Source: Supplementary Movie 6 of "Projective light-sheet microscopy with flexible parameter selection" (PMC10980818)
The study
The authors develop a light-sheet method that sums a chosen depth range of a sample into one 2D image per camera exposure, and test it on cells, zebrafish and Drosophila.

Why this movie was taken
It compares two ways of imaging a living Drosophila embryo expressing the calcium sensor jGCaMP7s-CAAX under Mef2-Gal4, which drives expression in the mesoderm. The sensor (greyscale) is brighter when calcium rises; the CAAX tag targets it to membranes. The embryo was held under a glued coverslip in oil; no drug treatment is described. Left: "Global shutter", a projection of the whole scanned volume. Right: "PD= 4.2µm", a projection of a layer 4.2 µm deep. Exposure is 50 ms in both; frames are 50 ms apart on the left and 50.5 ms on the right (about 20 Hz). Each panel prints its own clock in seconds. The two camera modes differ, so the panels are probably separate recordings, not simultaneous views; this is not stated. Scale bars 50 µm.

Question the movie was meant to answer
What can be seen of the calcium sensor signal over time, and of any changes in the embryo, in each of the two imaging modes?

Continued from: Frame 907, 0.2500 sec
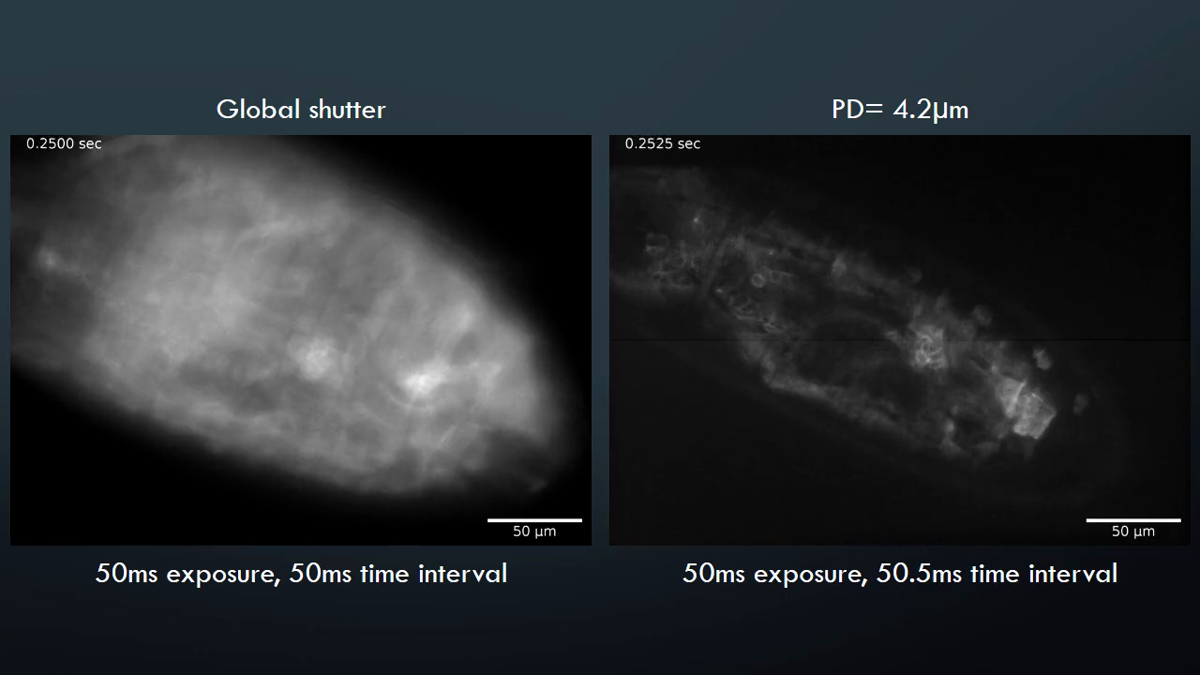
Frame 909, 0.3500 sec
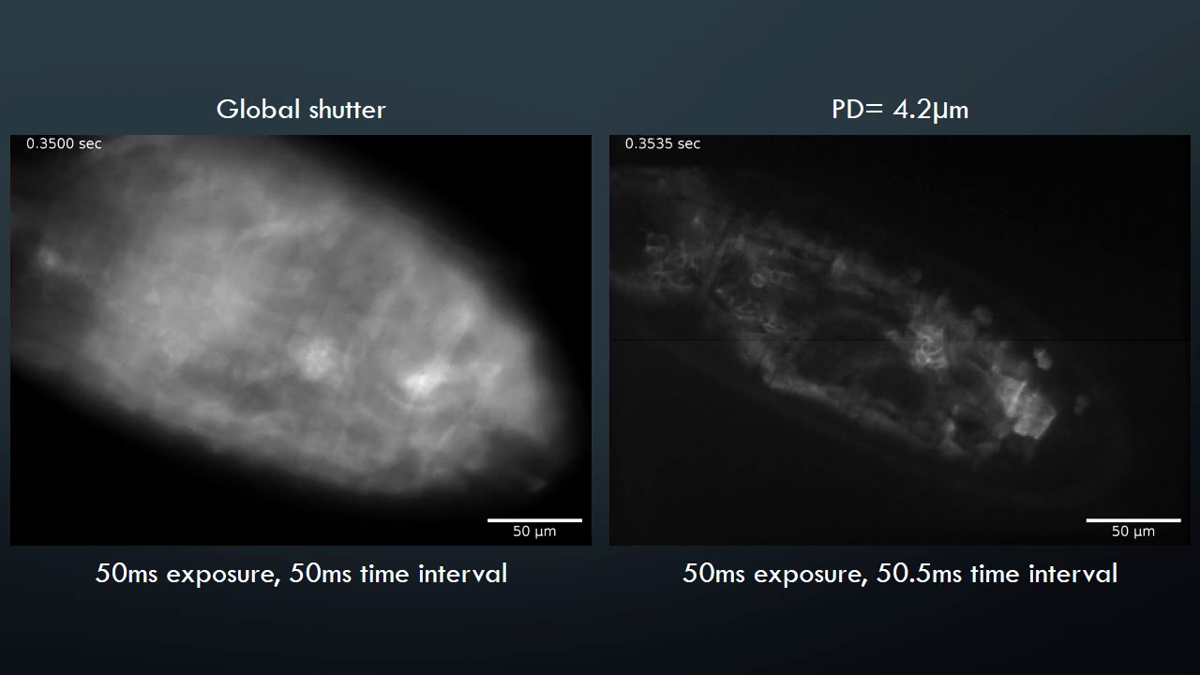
The box-like muscle near the tapered end changes only slightly over this tenth of a second: it goes on dimming smoothly, without a sudden twitch. In the 4.2 µm layer, it keeps its corners in place and does not shorten, while losing roughly another 5% of its signal, the same pace as in the first quarter-second. The adjoining cells toward mid-body fade less, so their shared edge looks a little sharper. Fixed outlines with a steady loss of light fit calcium clearance during relaxation better than sliding or contraction of these cells, although the step is small.

The mid-body cluster, the small ring and the flank bands stay put, so the rest of the body wall is still quiet. In the full-volume projection, both bright patches dim by about 1% with the tissue around them, giving no evidence of a calcium rise or fall. Most of the fall and the slight lengthening seen by 1.15 s must therefore come later.

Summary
Embryonic body-wall muscle contracts when calcium rises and relaxes as pumps clear it; jGCaMP7s-CAAX reports that calcium at muscle membranes. Here, muscles fired locally and repeatedly, with no embryo-wide wave.

In the 4.2 µm layer, a box-like muscle near the tapered end dimmed by half and lengthened slightly in the first second, probably relaxing. A flank block lit up at about 4.5-5.2 s, was shortest near 6 s and re-lengthened by 6.9 s. Neighbouring blocks then joined, eased near 13 s and rebrightened, probably through repeated activation. The middle block relaxed by 16.0 s and the farthest by about 17-20 s. Activity later passed both ways along the row, until a lull from about 33 s. Firing resumed by 42-45 s, and an opposite-flank muscle shortened at 48.0-49.3 s, then recovered. The rim of a probable gut loop brightened in sequence at 56.5-59 s.

In the full-volume projection, probably a separate recording, muscles fired on opposite flanks near 6 and 8.5 s, and squared blocks flashed near 15 and 19.5 s. Looped fibres glowed at 28-33 s, a transverse muscle pulled in the body margin at 46-52 s, and a flank row fired block by block from 52 s.

Whether nerve or muscle triggers the bursts is unknown.

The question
The movie answers this partly. The 4.2 µm layer resolves cell outlines (0 s) and cross-striped, shortened blocks (10.9 s), so brightening can be matched to contraction and recovery. However, tissue also moves through this layer, so brightness alone cannot prove a calcium change; the gap that opened in the row at about 32.3 s and closed by 39.4 s is one example. The full-volume projection blurs cell borders but is less sensitive to depth shifts, so local brightening of looped fibres (31.15 s) and transverse muscles (51.7 s) is better evidence of calcium rises. General dimming there, steepest in the first seconds, is probably mostly bleaching. Because the panels show different events at matching times, they cannot validate each other event by event.

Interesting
1. Neighbouring blocks were recruited in both directions and some fired again before fully relaxing. In other work, embryos pass from brief muscle-driven twitches to uncoordinated nerve-driven bursts and then partial waves (PMC3631234), and this pattern could belong to any of those phases. Confidence in the sequence is moderate, in the cause low. Silencing motor neurons, or blocking synaptic transmission, while imaging the same muscles would separate these.

2. Some muscles brightened with no visible shortening, such as the squared blocks near 15 and 19.5 s in the full-volume projection. Their ends may be held, or calcium may rise before contraction is effective. The transverse muscle is a warning: it looked nearly unchanged in length, yet the body margin beside it sank in by about 7 µm, so force can be missed. Confidence is moderate for the calcium rise, low for the explanation. A calcium-insensitive membrane marker and a sarcomere label, imaged together in thin stacks, would test it; cutting one attachment would test held ends.

3. The rim of a dark, already visible interior loop brightened from about 56.5 s, first toward the tapered end and then farther round, while one side folded inward. It could be a calcium rise travelling in visceral muscle around a gut loop; such pulses trigger gut contraction in other embryos (PMC9275821). Confidence is moderate for the rise, lower for the identity, since small depth shifts remain possible. A visceral-muscle marker with fast volumetric imaging would show its identity and whether it contracts itself.

